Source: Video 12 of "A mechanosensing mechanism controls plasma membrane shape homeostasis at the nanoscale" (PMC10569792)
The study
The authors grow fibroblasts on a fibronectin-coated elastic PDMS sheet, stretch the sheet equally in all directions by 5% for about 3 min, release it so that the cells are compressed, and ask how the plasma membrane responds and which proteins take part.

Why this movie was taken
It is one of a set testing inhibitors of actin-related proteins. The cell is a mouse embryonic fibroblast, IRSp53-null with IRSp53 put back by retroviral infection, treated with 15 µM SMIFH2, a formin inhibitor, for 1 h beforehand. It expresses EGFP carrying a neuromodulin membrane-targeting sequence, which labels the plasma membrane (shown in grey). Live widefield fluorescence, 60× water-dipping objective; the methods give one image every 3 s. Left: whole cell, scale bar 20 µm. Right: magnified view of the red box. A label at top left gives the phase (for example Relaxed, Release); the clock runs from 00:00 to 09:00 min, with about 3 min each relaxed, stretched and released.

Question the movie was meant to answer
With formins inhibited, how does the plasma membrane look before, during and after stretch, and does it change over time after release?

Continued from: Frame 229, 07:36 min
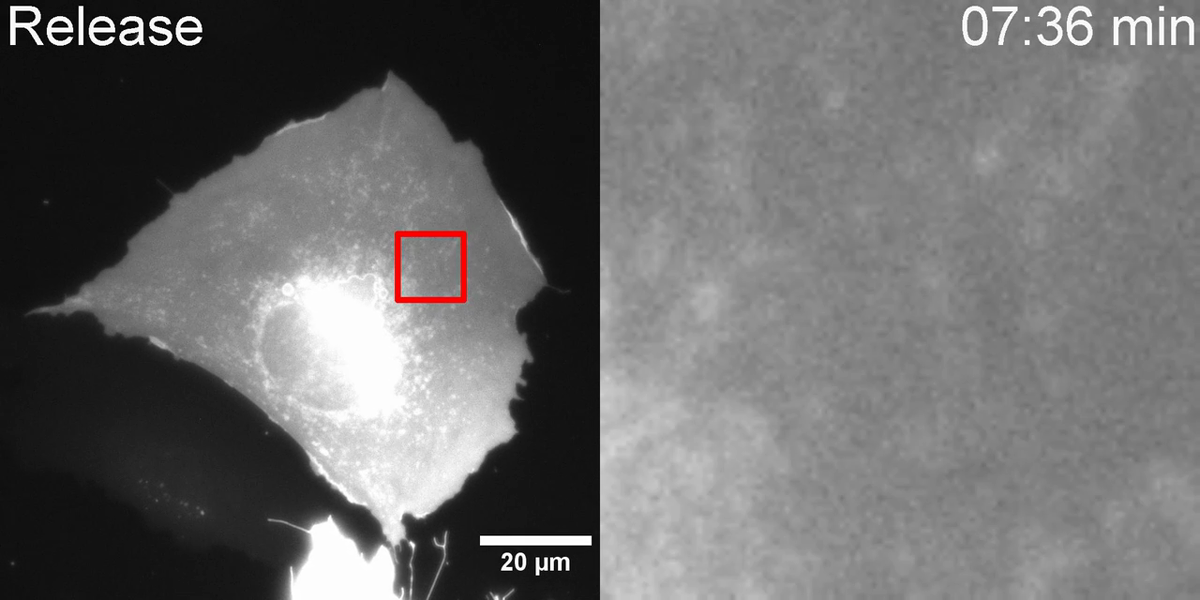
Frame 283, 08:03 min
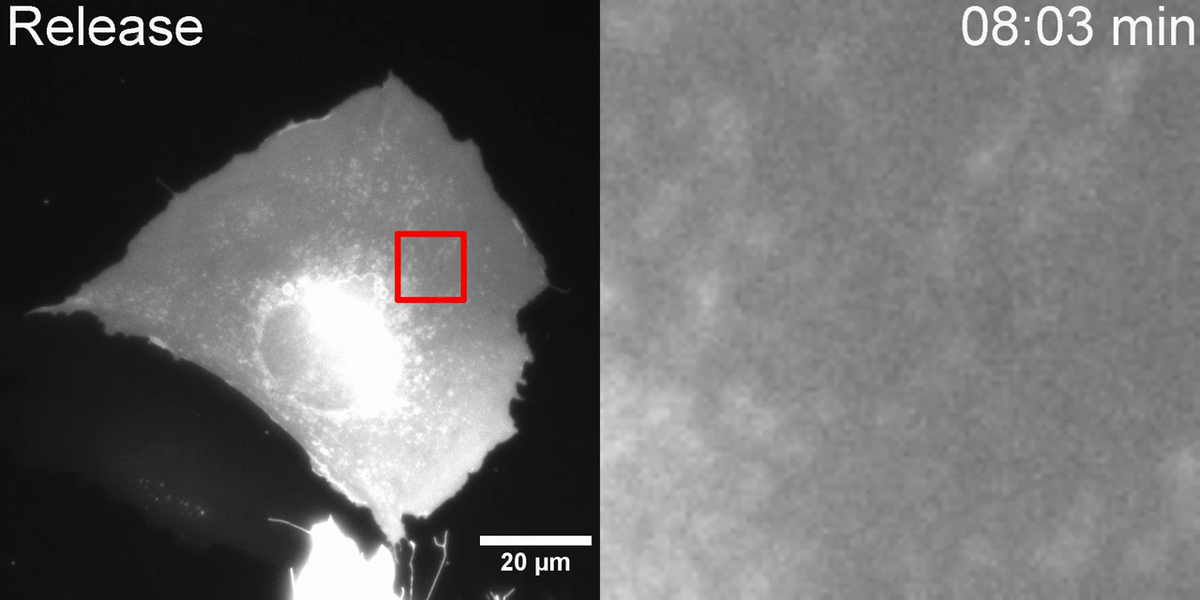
The fibroblast keeps its membrane flat two minutes after release, so fold clearance has held with SMIFH2 present. No compact fold returns to any of the five original sites. The patch on the nuclear side stays in place but alternates between elongated and compact, tightest at 07:54. The small spot brightest at 07:36 softens within seconds, leaving the faint streak on which it lay, one of the two present since rest. Reversible changes like these fit recycling vesicles or tubules near the surface better than folds, which faded one way. The streak could also be membrane draped over an actin bundle.

The margin nearest the magnified area is re-spreading: a thin new lamella moves out past the old bright rim, which shortens, breaks up and is left as a small remnant inside the new edge. Probably the ruffle is dissolving into a flat protrusion, so membrane held at the edge is spent on footprint, and the cell as a whole is back at its resting area. The rim across the nearest pointed tip weakens, but small ruffles persist along the concave edge near the bright neighbour. Ruffling is therefore subsiding unevenly, perhaps as membrane tension recovers, although tension is not measured here. The notched flank toward the neighbour remains set back.

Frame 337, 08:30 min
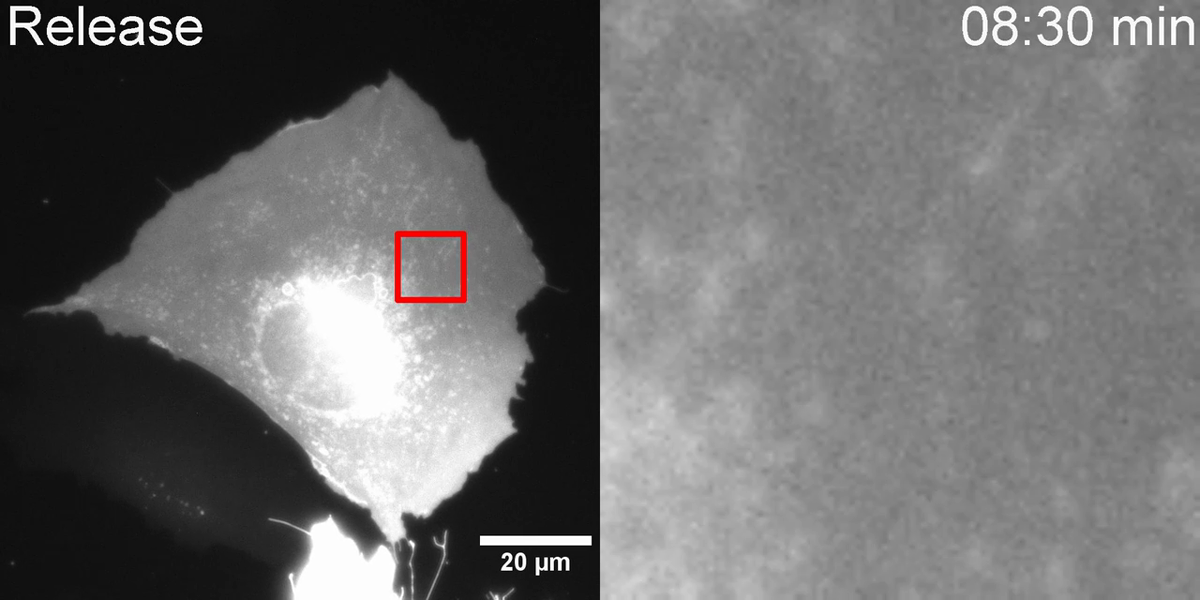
The fibroblast has settled into a near-resting state two and a half minutes after release: its membrane stays flat, and no compact fold returns to any of the five original sites. What still changes in the surface view is probably internal membrane traffic. The nuclear-side patch remains elongated but softens by 08:30, while a small spot beside it comes and goes, clearest at 08:24. The denser patches nearer the nucleus also reshuffle without net gain or loss.

The faint streak nearer the nucleus keeps its place and orientation throughout, and its parallel partner is visible too, both where they lay at rest. Such stability makes a freely moving vesicle unlikely and favours a tubule or membrane lying along a cytoskeletal fibre, though the label cannot show which.

At the margin nearest the magnified area, the remnant of bright rim fades almost away and the newly extended lamella draws back part of the way. Protrusion there has ended, although faint ruffles still line other stretches of edge. The total footprint stays at its resting value. The flank toward the bright neighbour remains set back, so area has been restored but redistributed along the margin.

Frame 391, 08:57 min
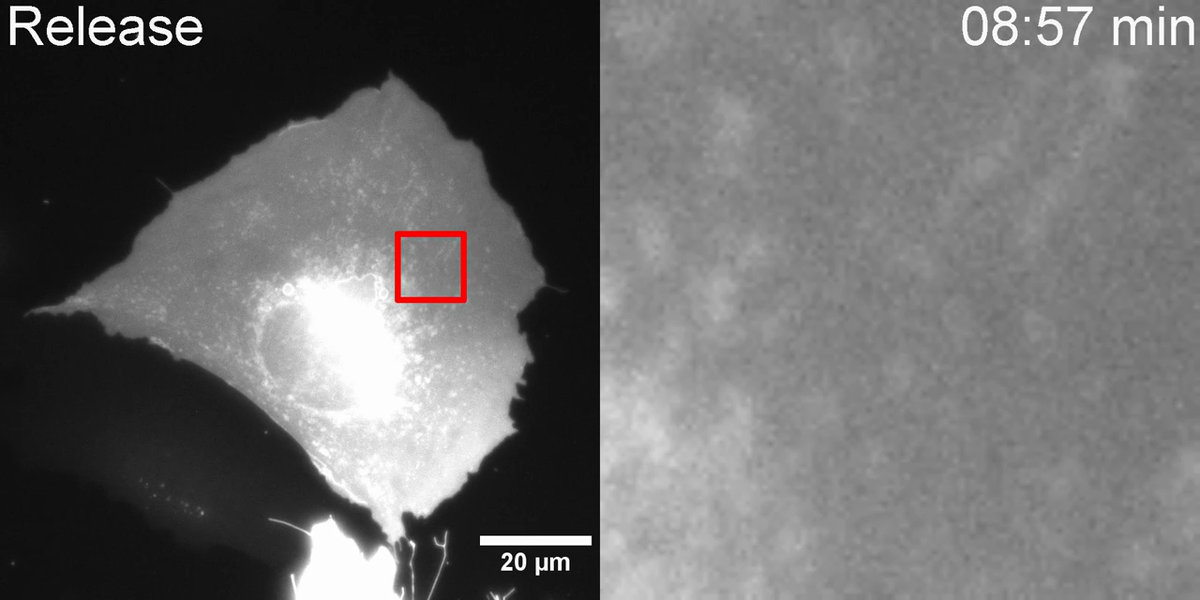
The fibroblast nears the end of the recording, about three minutes after release, with its compression folds still cleared: none of the five original sites regains a compact spot. The nuclear-side patches still tighten and loosen reversibly, so membrane traffic probably continues.

The two faint parallel streaks vary in clarity, the one farther from the nucleus looking more distinct from about 08:33 while its partner softens by 08:57. Both lie where they lay before stretch, so neither is a product of compression. Their shared, stable orientation fits membrane lying along actin bundles or tubules along microtubules. Shallow ridges in the surface are also possible, so "flat" should mean only free of compact folds.

The margin nearest the magnified area loses its last trace of rim by about 08:45 and returns close to its resting line, while the flank toward the bright neighbour stays set back and a few faint ruffles persist elsewhere. With SMIFH2 present, the cell therefore formed folds on release and cleared them within about a minute to eighty seconds, arguing against a strict formin requirement. That is near the timing in untreated cells of the same study and unlike the Arp2/3-inhibited cell, whose folds last to the end.

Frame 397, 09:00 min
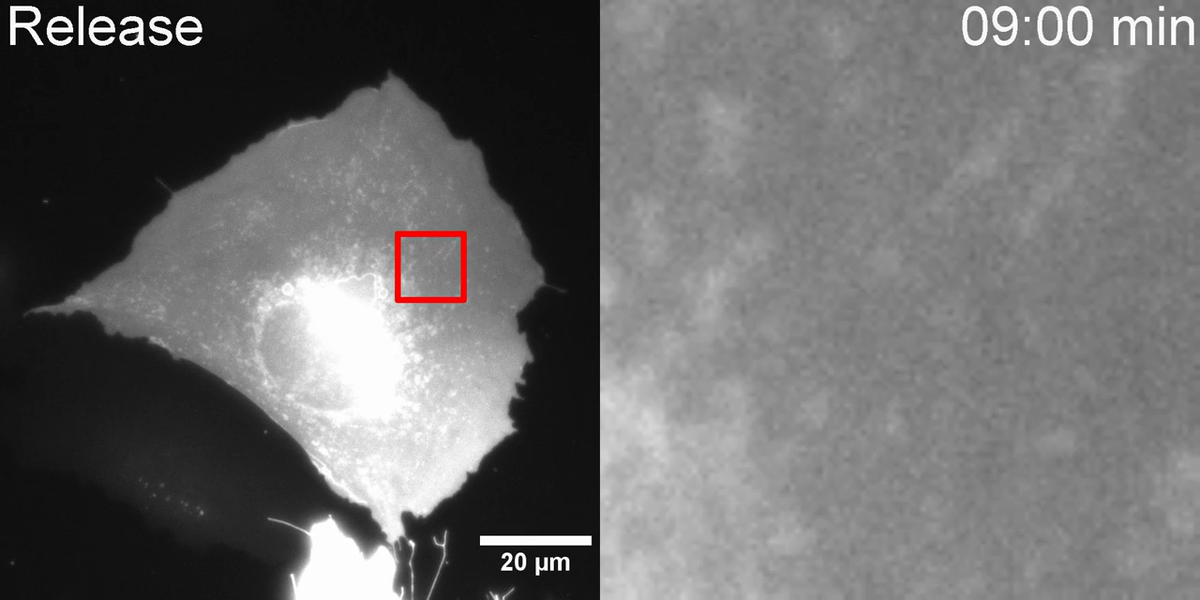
The fibroblast does not visibly change its surface or shape in these last three seconds. Its membrane stays free of compact folds and its outline holds, so clearance in SMIFH2 lasts to the end of the recording.

The nuclear-side patches only reshuffle, one of them drawing out into a short oblique shape, which fits vesicles or tubules moving beneath the surface. The streak nearer the nucleus is distinct again while its parallel partner looks patchier, so their clarity fluctuates over seconds. Both keep their orientation, which still fits membrane lying along cytoskeletal fibres, as tubules or shallow ridges.

The cell has regained a smooth surface and its resting footprint, but not the same edge: the flank toward the bright neighbour remains slightly set back while other stretches lie at or just beyond their old line. Clearing folds and restoring each part of the margin are therefore at least partly separate processes.

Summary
A spread fibroblast holds its plasma membrane over an actin cortex and on adhesions to the sheet. At rest (00:00–02:00), its membrane was free of compact folds. Stretch (03:00–05:00) carried the tips outward by about 6%, while unanchored margin bowed inward, probably under raised tension, so the footprint grew only about 3%. Release (06:00) left the footprint about 3% below rest, and the membrane marker revealed five bright spots in the magnified area and many over the cell body, probably local folds buckling from the cortex. They faded in place and unevenly, typically to half contrast within about 20 s; two were still distinct in the magnified area at 06:42, and nearly all were gone by 07:09. The margin re-spread over the same period, fastest in the first 18 s, reaching within 1% of rest by 06:18 and full area by about 08:00. Bright rims, probably Arp2/3-driven ruffles, formed from about 06:06–06:12. The one nearest the magnified area was gone by 08:45, but faint ruffles lasted elsewhere to 09:00. To 09:00 the surface stayed free of compact folds. Total area recovered, but the flank toward the bright neighbour, already notched at rest, remained slightly set back.

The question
With SMIFH2 present, the membrane was nearly even before stretch (00:00–02:00) and during it (03:00–05:00). It gained compact bright spots on release (06:00), most of which faded by 06:42 and nearly all by 07:09, without returning by 09:00. The movie therefore clearly shows change over time in this cell. SMIFH2-sensitive formin activity seems not strictly required for forming or clearing folds: untreated cells in the same study (a human dermal fibroblast and an IRSp53-overexpressing mouse fibroblast) cleared theirs by about the same time, whereas a CK-666-treated cell, with Arp2/3 inhibited, kept its folds to 09:00. The slowest folds here outlasted those of the human cell, but single cells cannot establish slowing. Incomplete inhibition remains possible. SMIFH2 can also inhibit myosins (PMC8121067), although a cell given para-nitroblebbistatin lost most of its folds too. Defocus is not a sufficient cause, since vesicle-like patches kept their contrast as folds vanished.

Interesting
1. Re-spreading and fold clearance coincided (06:00–07:09), and ruffle-like rims outlasted both. Lower tension may favour protrusion, which could take up surplus membrane; in neutrophils, raised tension restrains actin assembly (PMC4900667). The timing is clear, the link a guess. The CK-666 cell, which kept its folds, showed no comparable rims, which fits but does not prove it. Test: measure tension with Flipper-TR or tethers, and block spreading without inhibiting Arp2/3, for example on adhesive micropatterns.

2. Neighbouring folds cleared at different times (within seconds to about 80 s). Local cortex or fold shape may set the rate. Uneven fading is fairly certain, the cause unknown. In the IRSp53-overexpressing cell, IRSp53 marked the folds, so its recruitment could matter. Test: image actin and IRSp53 at many folds, and compare fading times with recruitment.

3. Perinuclear membrane looked brighter and broader at once on release and brightened a little further to 09:00. Endocytosed membrane could be accumulating there, but the light outside the cell rose too, so focus, stray light or cell thickening is likelier; confidence is low. Test: confocal stacks and a surface-dye uptake assay. The parallel streaks were present at 00:00, so they probably follow existing fibres rather than result from compression.

